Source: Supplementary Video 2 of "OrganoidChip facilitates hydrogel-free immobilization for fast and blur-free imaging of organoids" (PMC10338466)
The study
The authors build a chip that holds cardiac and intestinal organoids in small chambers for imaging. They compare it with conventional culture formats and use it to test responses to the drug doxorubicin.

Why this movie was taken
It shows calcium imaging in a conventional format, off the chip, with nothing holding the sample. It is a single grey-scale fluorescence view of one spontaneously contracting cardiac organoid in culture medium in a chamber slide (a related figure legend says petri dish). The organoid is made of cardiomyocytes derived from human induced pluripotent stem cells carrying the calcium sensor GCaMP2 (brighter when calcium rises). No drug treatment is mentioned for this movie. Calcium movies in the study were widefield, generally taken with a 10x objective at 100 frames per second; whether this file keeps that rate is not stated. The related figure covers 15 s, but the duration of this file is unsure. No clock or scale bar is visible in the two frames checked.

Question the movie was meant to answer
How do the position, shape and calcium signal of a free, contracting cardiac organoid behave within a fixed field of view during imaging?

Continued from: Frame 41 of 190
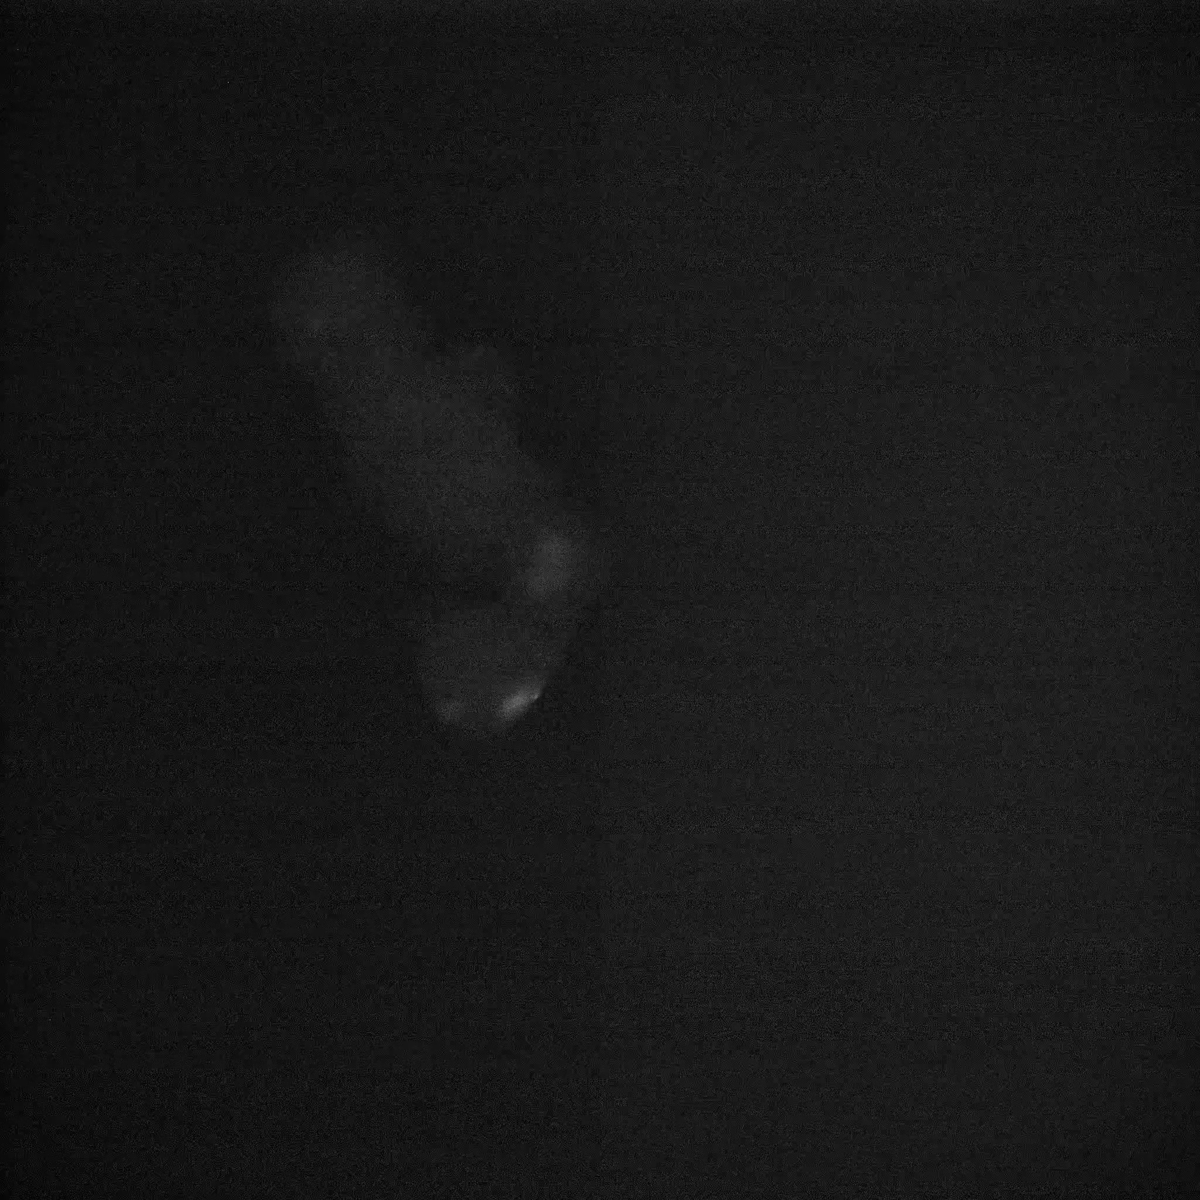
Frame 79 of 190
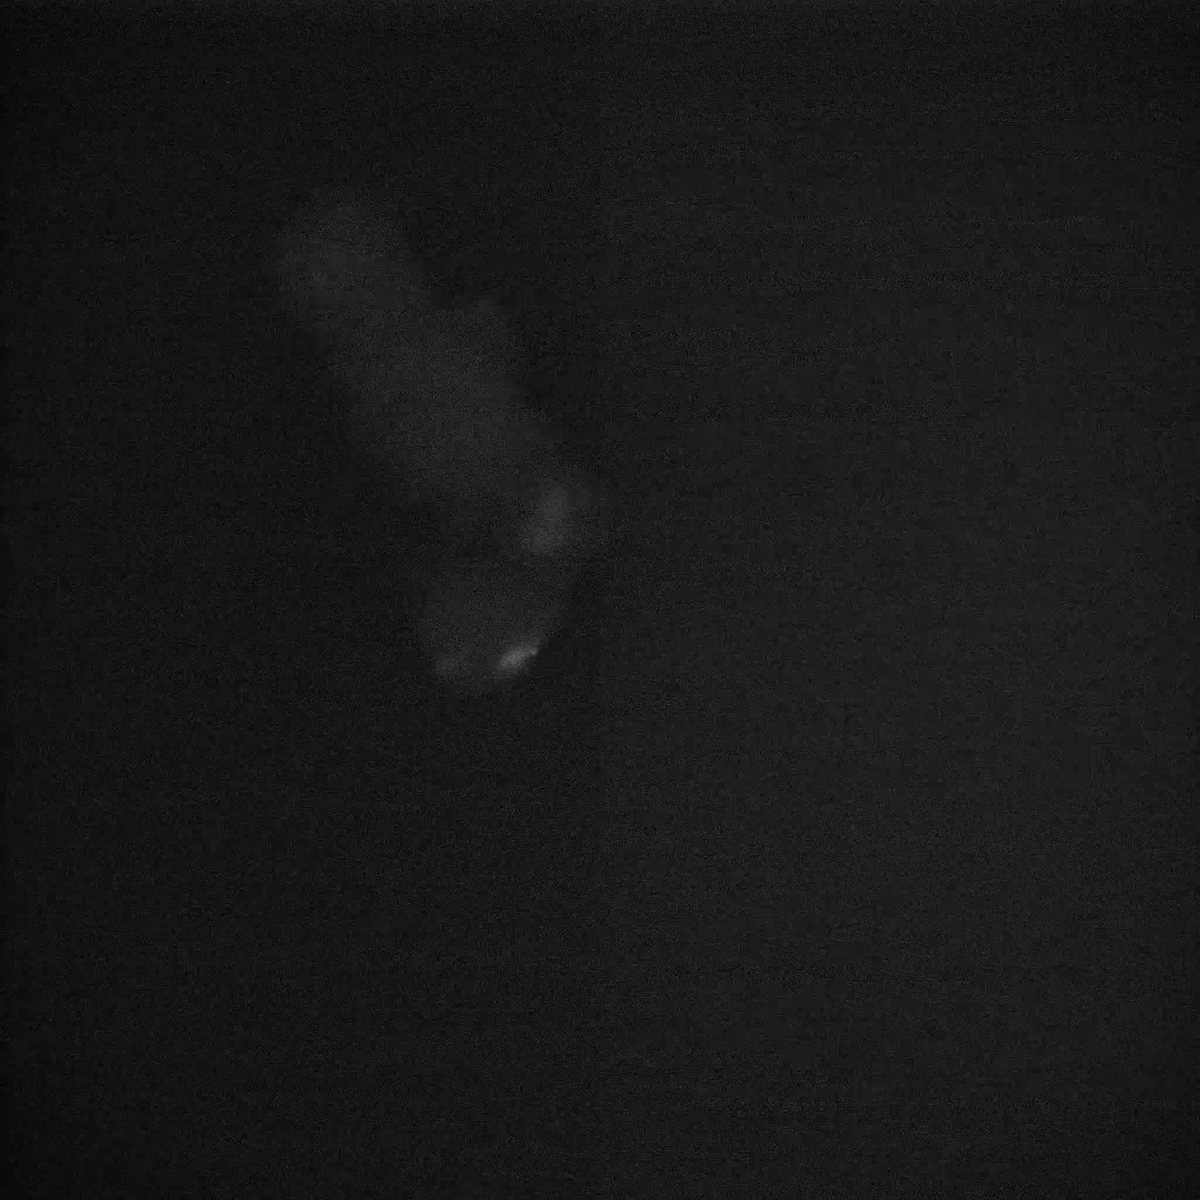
The organoid keeps a steady rhythm and is again clearing calcium just after a beat, in nearly the same state as at frame 41. Upstrokes begin near frames 9, 38 and 76, spacings that fit a constant cycle of about nine and a half frames, as expected from a stable pacemaker whose site remains unseen.

The activation order holds too. GCaMP2 rises first at the far end and along the body at frame 76, the flank bulge and lobe peak at frame 77, and the far end fades earliest. The lobe's lag is clear again, favouring a fixed conduction route or locally slower calcium release over chance. The bright edge patch does not flare with the lobe around it, further suggesting that it is not beating.

Between beats the organoid has drifted farther, far end leading, by much more than any contraction visible here. Its shape is largely kept, so passive transport remains likelier than beat-driven propulsion. A fixed measuring region would therefore mix calcium with displacement.

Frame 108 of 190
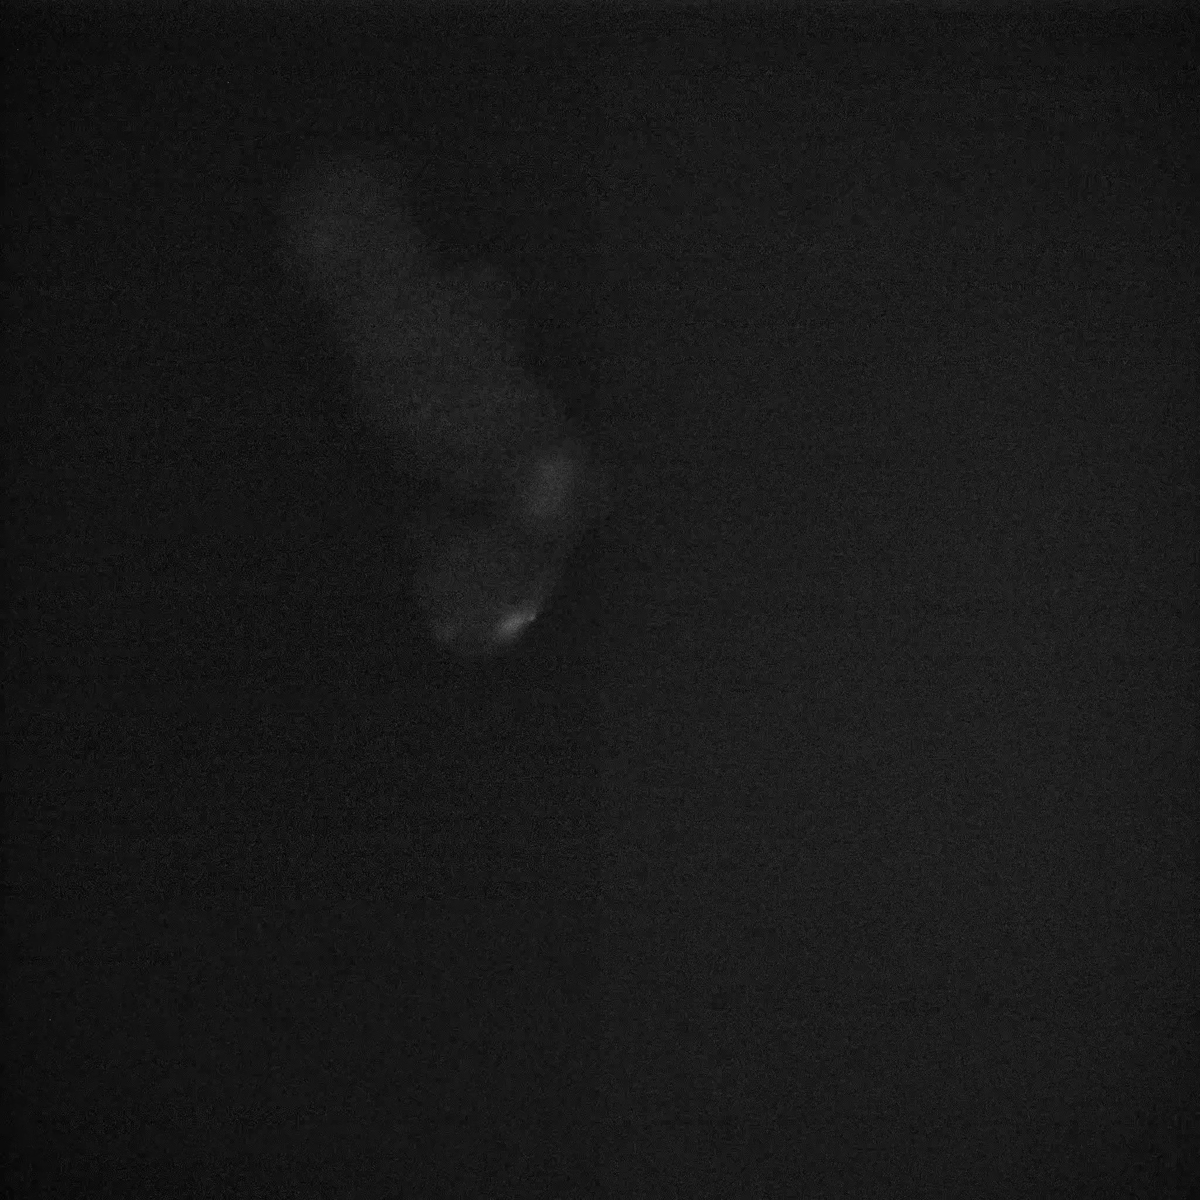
The organoid has fired another beat and cleared nearly all of its calcium, with no sign that its rhythm or recovery is failing. GCaMP2 stays low through frame 104, is high throughout the muscle by frame 105 and has almost returned to rest by frame 108. The upstroke falls where a cycle of about nine and a half frames predicts, so a stable pacemaker and preserved gap-junction coupling remain the likeliest explanation.

The far end again loses signal before the body and flank bulge, consistent with earlier activation or faster local calcium removal. The bulge and lobe are already bright at frame 105, so this beat neither confirms nor contradicts their lag. The lobe's edge patch still does not flare, supporting a non-beating source. It and the bend patch have, however, dimmed by about a sixth since the start while the muscle's transients have not failed, probably through bleaching or a change of focus rather than falling calcium.

The tissue has moved farther, far end leading, at the same steady pace as before, with its form largely kept. It has also turned by about 2 degrees, bringing its long axis nearer the direction of travel. A sliding stage would move the tissue without turning it, so at least part of this motion belongs to the organoid or the medium around it.

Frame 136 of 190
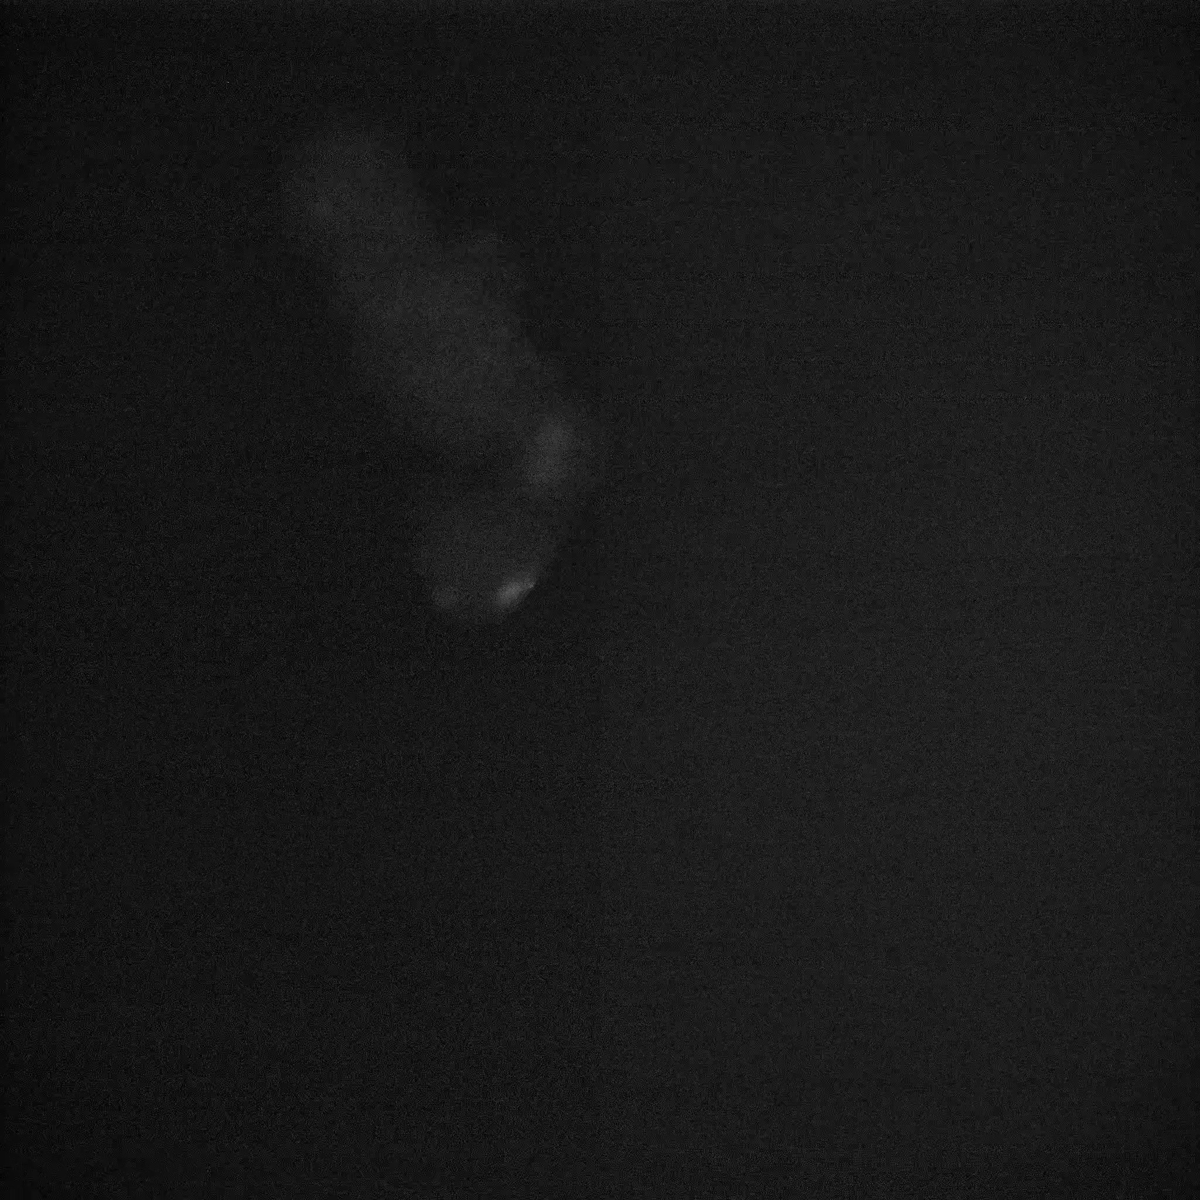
The organoid has completed another beat on schedule and is clearing the last of its calcium. Thirteen cycles since the first upstroke, GCaMP2 jumps between frames 132 and 133, where a period of about nine and a half frames predicts, so the pacemaker is still regular.

The far end is at its peak by frame 133 and the body close behind; the flank bulge and lobe, then about two thirds to three quarters up, strengthen further at 134. By 136 most tissue is only slightly above rest. The bulge's lag is visible again and the lobe's less so, favouring a fixed route or slower local calcium release. The edge patch again barely pulses.

The organoid has drifted farther, far end leading, with its form largely kept and no change of pace. During the beat the lobe's edge moves quickly toward the bend while the bend patch moves slightly the other way. The gap between them closes by roughly 3% at 133 and 134 and opens again by 135 to 136, so this step is contraction and relaxation, not travel. Between beats the tissue keeps drifting without it, so medium flow or another steady cause remains likelier than propulsion by contraction.

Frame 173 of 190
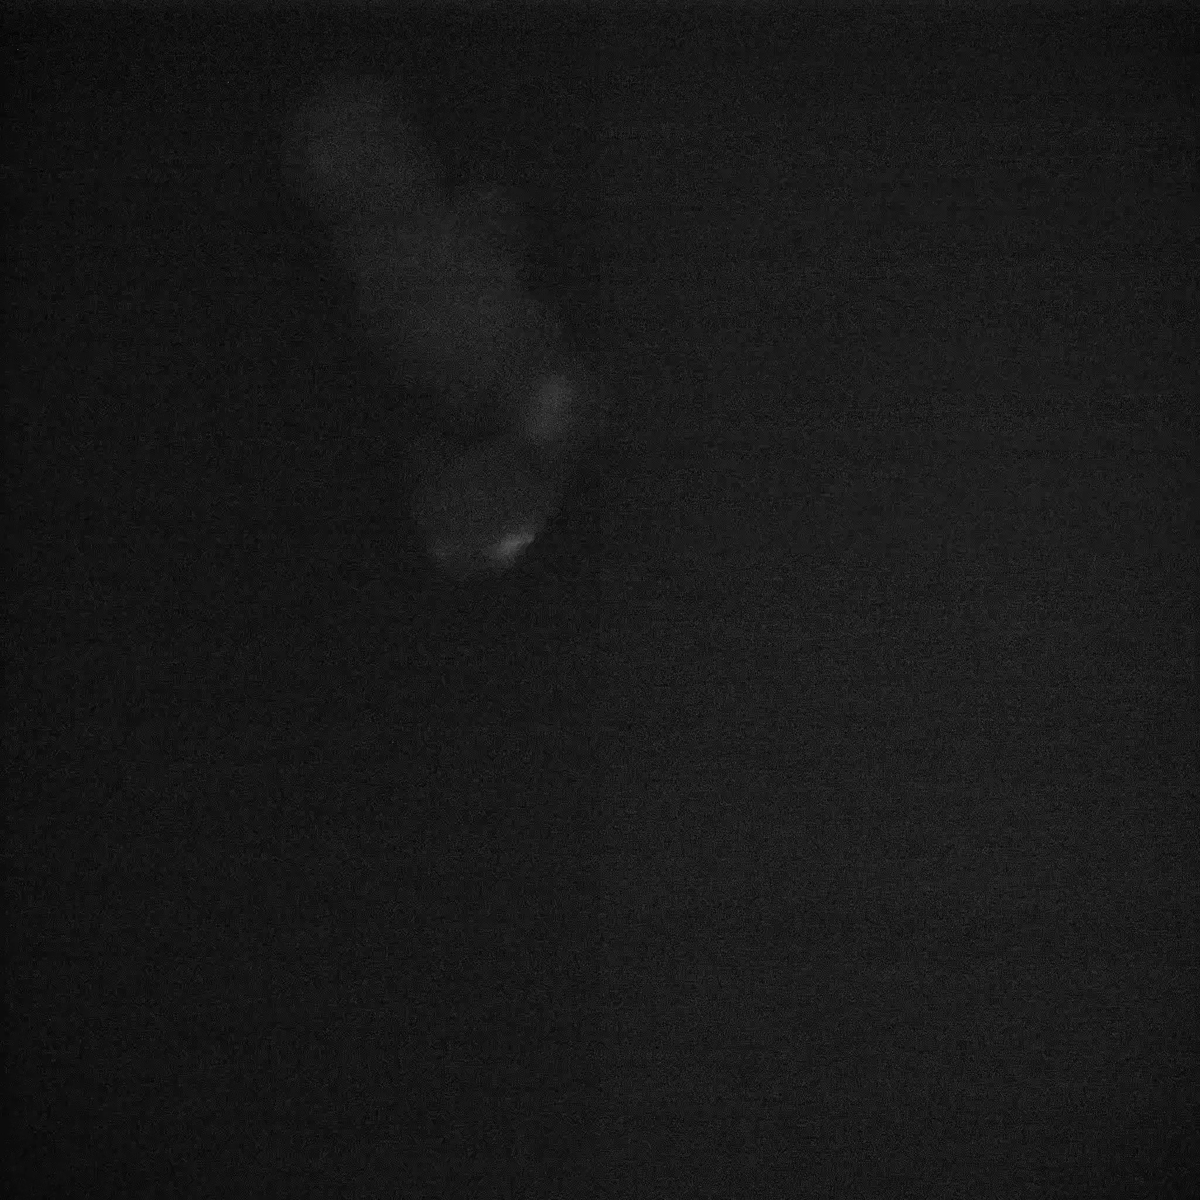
The organoid has fired four more beats and is again near the end of calcium removal, with its rhythm and recovery holding. GCaMP2 is at rest through frame 169 and jumps throughout the muscle at 170, seventeen cycles of about nine and a half frames after the first upstroke, so the unseen pacemaker shows no slowing.

The far end peaks at 170 and fades first, while the flank bulge peaks at 171 and stays bright at 172. The lobe also lights at 170, so the body-to-lobe delay is again unresolved. The edge patch still barely pulses, and it goes on dimming slowly while the muscle's transients stay strong.

The organoid keeps its shape but has moved farther, far end leading and somewhat oblique to its long axis. The lobe creeps on steadily from 164 to 169, while calcium is low, at about four fifths of the average pace. Between 169 and 171 it jumps toward the bend as the muscle contracts, then slips back slightly at 172 as it relaxes. Drift between beats therefore supplies most of the displacement, and the reversible step at each beat adds little lasting travel. Slow medium flow past unanchored tissue remains the likelier cause, with contraction at most a small helper.

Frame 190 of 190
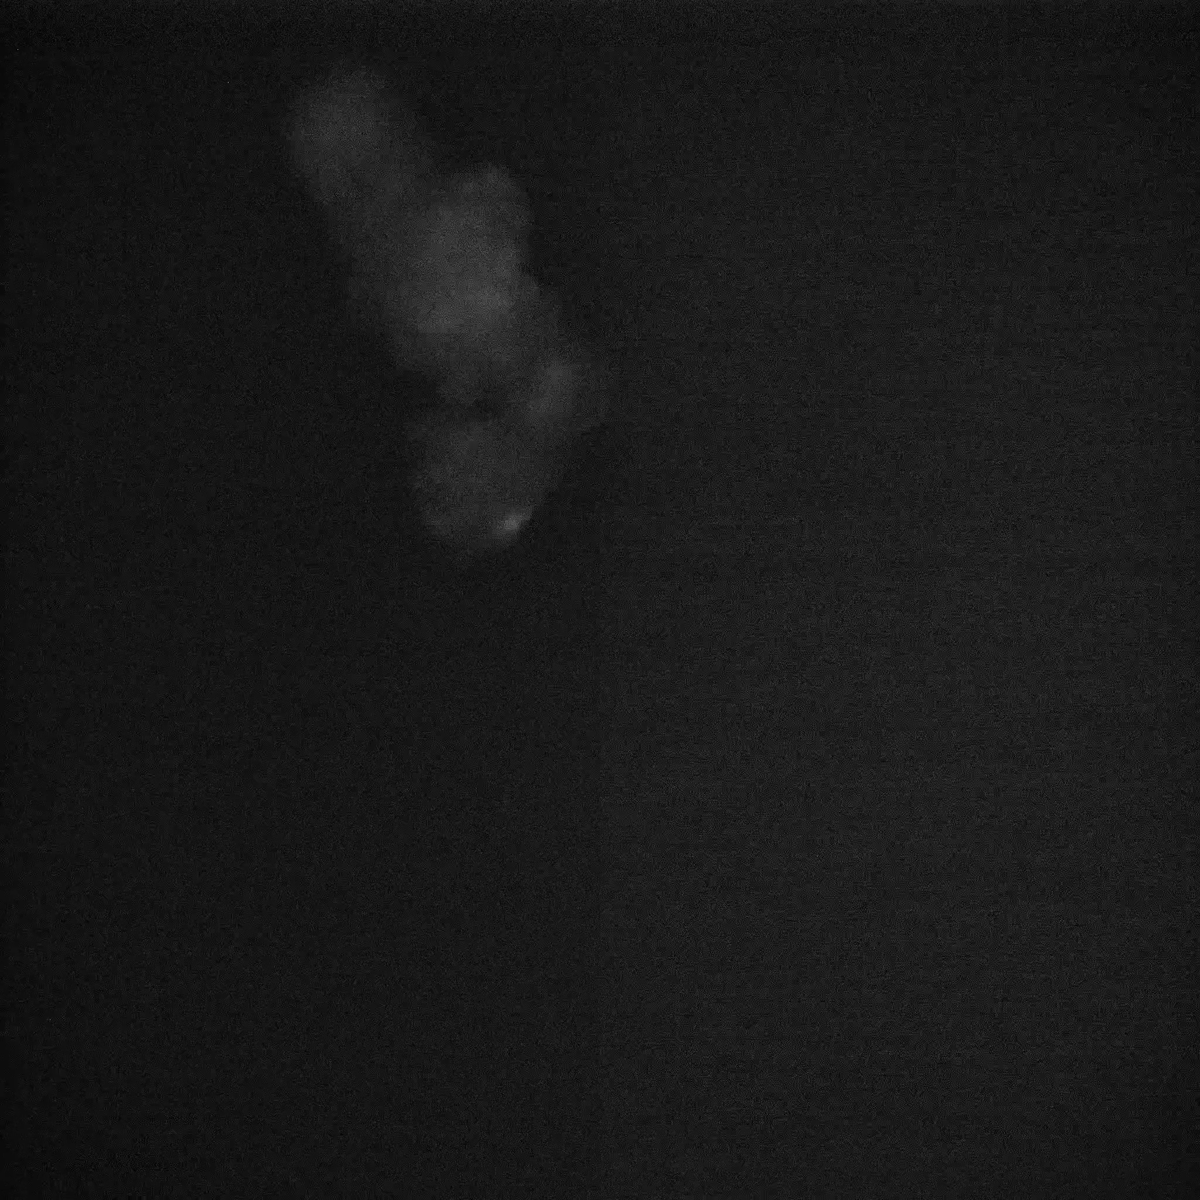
The organoid ends the movie in mid-beat, at about the calcium peak, with its pacing unchanged. The tail of one transient clears by about frame 184, GCaMP2 stays low through 188, then jumps throughout the muscle at 189, nineteen cycles of about nine and a half frames after the first upstroke. The transient looks much like the early ones, slightly weaker in the lobe and stronger in the flank bulge. That uneven change fits a slow turn or shift of focus better than failing calcium release or removal.

The far end is already fading at 190 while the flank bulge is still rising to its peak, as in earlier beats; the lobe rises with the body, so its delay remains unresolved. The edge patch becomes smaller rather than flaring, as it does whenever the muscle contracts, probably because contraction tilts the lobe or shifts its focus, which again argues against a calcium response there.

The tissue has moved on since 173 at its usual pace. Most of this occurs while calcium is low, including the last frames before the beat, which points to steady drift rather than beat-driven nudging. Free tissue thus keeps its rhythm but not its position, so measuring its calcium requires tracking.

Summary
The organoid is spontaneously beating heart muscle. In such tissue, pacemaker-like cells excite their neighbours through gap junctions, calcium enters and triggers sarcoplasmic release, contraction follows, and SERCA and the sodium-calcium exchanger restore rest. GCaMP2 shows this cycle, with sensor delay. The movie opens in the tail of an earlier transient (frames 2–6); calcium rests by 7–8, jumps at 9, peaks at 10 and falls from 11. Twenty upstrokes occur between frames 9 and 189, one every nine and a half frames (near 80 per minute only if the file spans 15 s). Rhythm and recovery show no clear failure. The far end rises and fades first and the flank bulge lags most. The lobe's lag is clear only when a frame happens to catch the middle of an upstroke.

Each beat shortens the tissue: the far end draws in by about 2% of the organoid's length and the lobe moves toward the bend, then both relax. The organoid also travels over two fifths of its length, far end leading, at an almost constant average speed, while turning about 3 degrees. It drifts between beats at about four fifths of its average pace, so steady flow past unanchored tissue is likelier than nudging by beats. Stage drift alone would not turn it.

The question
The free organoid does not hold its position: it moves steadily, by nearly a fifth of the field's width, between frames 2 and 190. Its overall length and bent shape persist, with small, reversible shortening at each beat. Its calcium signal repeats regularly, rising throughout most of the muscle and falling within a few frames (9–11, 38–41, 133–136, 170–173). Because tissue leaves the kymograph line near frame 180, a fixed measuring region would confuse displacement with calcium; the turn means that even tracking should allow for rotation.

The movie answers clearly for position and rhythm, but only partly for shape and calcium amplitude, since widefield blur hides depth and tilt. It does not establish what drives the drift, and without a confined sample it cannot show that confinement helps.

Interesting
The far end leads and fades before the flank bulge in beat after beat. Earlier activation or faster calcium removal could explain the early fading; I am confident of the pattern but not the cause. Faster imaging with a voltage dye would separate conduction from calcium handling, and partial SERCA inhibition would test removal.

The lobe's edge patch stays bright without flaring, and its kymograph trace barely pulses. It and the bend patch lose about a quarter of their signal over the movie while muscle transients continue, probably by bleaching or focus change. The edge patch may hold dead, stressed or non-muscle cells, or autofluorescent material. I am confident that it responds weakly, but not of its identity. Viability dye, troponin staining and imaging outside GCaMP2's excitation band would help.

The lobe steps quickly at each upstroke (131–136, 169–173), which looks like ratcheting, but the step largely reverses as the muscle relaxes and drift goes on while calcium is low. I am fairly confident that beating is not the main drive; a small lasting push per beat is not excluded. Stopping contraction with blebbistatin while calcium continues, and tracking passive beads beside the organoid, would separate propulsion from flow.

